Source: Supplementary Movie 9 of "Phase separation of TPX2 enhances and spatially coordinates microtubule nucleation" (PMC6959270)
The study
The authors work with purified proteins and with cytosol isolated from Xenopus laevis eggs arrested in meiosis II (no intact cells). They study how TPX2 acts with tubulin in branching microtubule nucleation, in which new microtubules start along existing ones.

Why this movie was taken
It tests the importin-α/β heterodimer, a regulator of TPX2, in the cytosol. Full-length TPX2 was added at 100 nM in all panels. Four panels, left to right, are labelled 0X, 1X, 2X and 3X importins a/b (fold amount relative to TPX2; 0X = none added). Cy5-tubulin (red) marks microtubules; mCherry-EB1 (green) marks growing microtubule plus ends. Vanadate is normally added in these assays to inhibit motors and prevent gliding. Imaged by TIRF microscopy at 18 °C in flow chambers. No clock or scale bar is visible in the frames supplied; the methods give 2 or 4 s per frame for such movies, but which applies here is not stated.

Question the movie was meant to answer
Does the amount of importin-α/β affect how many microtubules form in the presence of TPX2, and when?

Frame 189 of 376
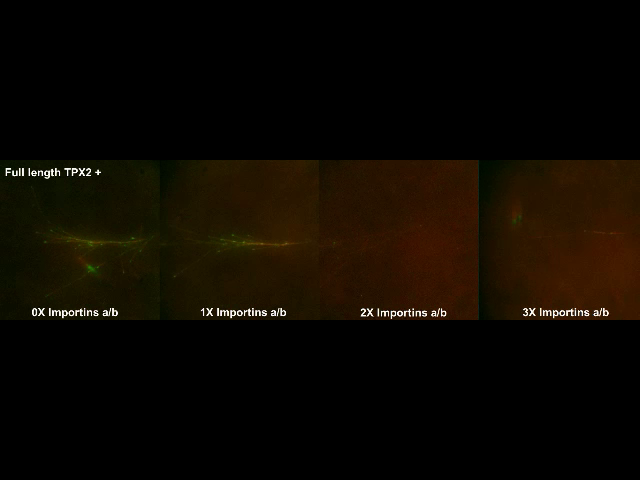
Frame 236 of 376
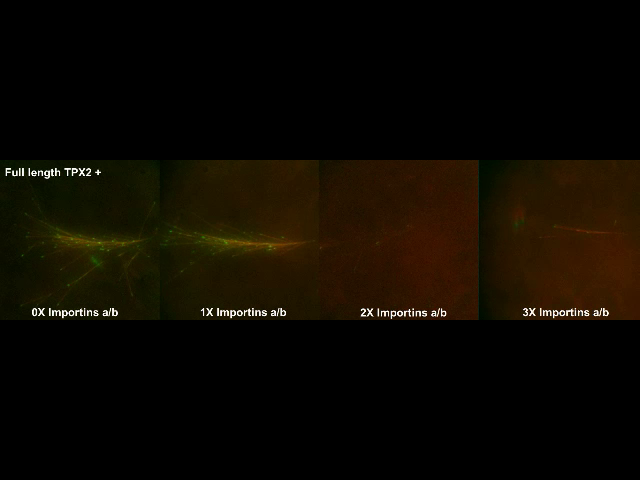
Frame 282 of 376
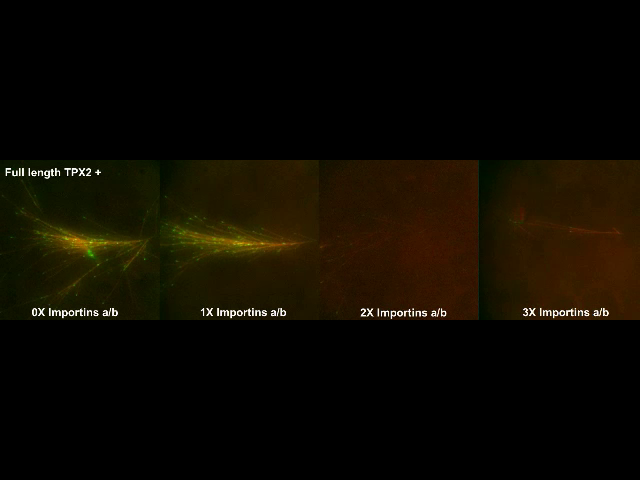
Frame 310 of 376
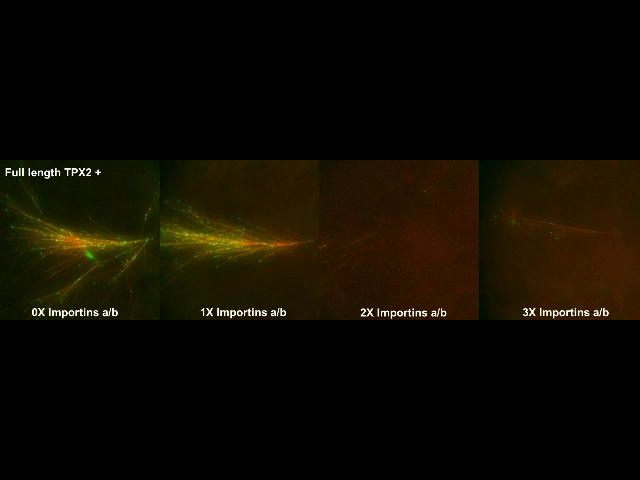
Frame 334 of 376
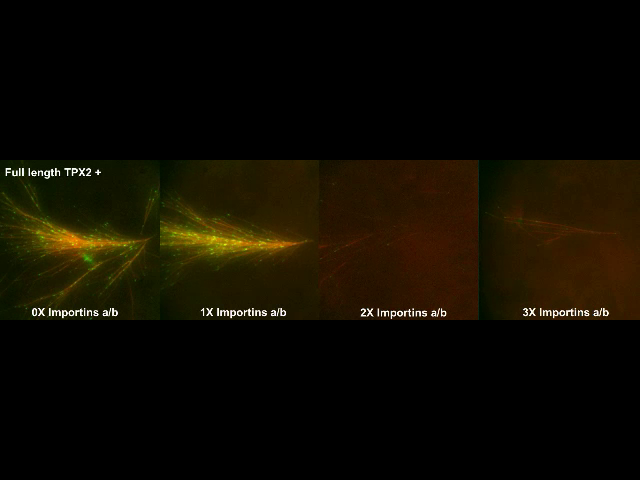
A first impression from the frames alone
Equimolar importin restrains far less than simple titration of TPX2 predicts. Seen: 1X builds a dense fan rivalling the main 0X fan, whereas 2X and 3X stay very sparse. Known from sources in the notes: importin-α/β binds TPX2 with nanomolar affinity in a 1:1:1 complex, and 25 nM TPX2 without added importin formed no fan in a companion movie. Inference: if 100 nM importin bound most of 100 nM TPX2, free TPX2 should lie near or below the amount that failed, yet amplification is mainly delayed. Microtubules, condensates or augmin may compete TPX2 away from importin; RanGTP or other cargoes in cytosol may occupy importin; bound TPX2 may be partly active; or the effective importin dose may be lower than nominal. The sharp 1X-to-2X change could mark exhaustion of such a buffer.

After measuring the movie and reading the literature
Matching importin to TPX2 delays microtubule fans
In frog-egg cytosol, importin added in equal amount to TPX2 delays but does not stop the microtubule fan while twice as much nearly abolishes it; the paper already plots this, and the later-measured, moderate binding strength leaves enough free TPX2 at equal dose for a fan to be expected, though it does not explain how sharply twice the dose shuts it off.

No free TPX2 was measured, so the mechanism is untested; what follows separates what is seen from what is calculated.

Seen: using one detector on the four panels, the last frames contain about 151 growing plus ends at 0X, 94 at 1X, 4 at 2X and 7 at 3X. The 1X fan starts later and its main fan catches up with the main 0X fan (central band 78.5 v 87). The whole 0X panel stays richer through side fans, and over the whole crop the 1X slope is half of 0X. I found no splice or serious saturation. The crop understates the lag that the paper sees in the full field.

Already reported: Fig. 6c shows the delayed 1X curve and flat 2X and 3X curves. In Fig. 6e, 3 of 3 replicates have 1X at 0.83-0.95 of the 0X rate and 2X at about 0.01-0.12. The authors call it threshold regulation. Their rate leaves out the lag.

The first reader's premise, that 100 nM importin binds most of 100 nM TPX2, does not hold at the affinity later measured, 75 ± 15 nM (PMC8390506). About 57 nM TPX2 stays free at 1X, 36 nM at 2X and 25 nM at 3X. In Movie 5, 50 nM TPX2 makes a late dense fan and 25 nM makes none. A late fan at 1X is thus expected, at a predicted rate of 0.74-0.77. "Far less than titration predicts" is not supported.

Against my own reading: 3 of 3 replicates lie above that 1X prediction, and 3 of 3 lie below the 2X prediction of 0.20-0.36. With the two fitted dose-responses, the measured affinity never fits all doses, even allowing extra TPX2 or weaker importin. It fits only if the TPX2 response is steeper than fitted (Hill 7 or more, against 3.2-5.5). Extra endogenous TPX2 or cargo fits only with tighter binding than measured. So simple binding accounts for survival at 1X, but not for the sharp loss at 2X. The calibration is also imperfect: its cytosol was TPX2-depleted and, by the Methods, contained RanQ69L, the state of Movie 9's cytosol is not stated in what I read, and 0X here is much slower than 100 nM in Movie 5. I therefore do not read the residue as a new buffer or a second target such as augmin (PMC10318467), though neither is excluded.

Deciding tests: free TPX2 in the same cytosol, doses between 1X and 2X, and a matched low-TPX2 series. As it stands, this is a published dose-response.

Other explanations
The rivals below explain the sharp 1X-to-2X step beyond simple binding; they are not exclusive. 
(a) Steeper TPX2 threshold than the averaged calibration (for example batch-specific): ~35%. For: works with Kd 75 at Hill 7 or more; replicates at 25 nM range 1-56 fold. Against: steeper than either fit.
(b) Endogenous TPX2 (25-100 nM) or other NLS cargo takes up importin: ~30%. For: fits with 20-100 nM extra. Methods say RanQ69L was added to immunodepleted cytosol to stop sequestration, so Movie 9 may be non-depleted (inference, not stated). Against: needs Kd below the measured one; endogenous importin may already hold that TPX2. 
(c) Active importin below nominal (GST-importin-alpha): ~15%. For: fits at 35-55% activity with the steeper calibration. Against: needs Kd 1-20 nM and never fits with Table 1 means. 
(d) Extra inhibition at 2X from a second importin target such as augmin, or non-stoichiometric inhibition: ~15%. For: importins stop augmin binding microtubules, at 10-fold excess (PMC10318467); affinity and inhibition do not rank alike. Against: untested at these doses. 
(e) Field selection or display as main cause: ~5%; Fig. 6e replicates agree. 
Importin-bound TPX2 retaining activity is not needed for 1X and is hard to square with silent 2X and 3X.

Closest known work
Nearest, opened: PMC6959270 (source), the same dose curve; and PMC8390506 (Safari et al. 2021): Kd 75 ± 15 nM, 1:1:1 complex, importin-alpha/beta blocks TPX2 condensation at 2-fold excess (1 µM TPX2, in vitro), the same 2X threshold; single importins need 10-20 fold excess in TPX2-depleted cytosol at 150 nM TPX2. It has no 1X heterodimer dose in cytosol in the passages read. 
PMC10318467 (augmin, selected passages opened): importins also block augmin binding to microtubules. 
PMC5679754 (abstract only): TPX2 microtubule-binding elements overlap the importin site. PMC12485936 (abstract only): CFDP1 lowers importin-alpha/TPX2 association. 
Left as new: only the arithmetic joining the later Kd to this dose curve, and the unexplained extra steepness between 1X and 2X.

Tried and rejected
Splices, frozen frames and saturation as the cause of 1X resembling 0X: rejected. Simple binding with exactly 100 nM TPX2, full activity and Kd 1-150 nM: fits 1X or 2X but not both with either fitted calibration. Measured Kd 60-90 nM with extra TPX2 and/or lower importin activity: 0 hits. Assigning 1X an exact TPX2-equivalent dose from Movie 5: dropped, because 0X (100 nM) in Movie 9 is itself much slower than 100 nM in Movie 5. A 3.5 s frame interval: dropped for ~4 s after the figure match.

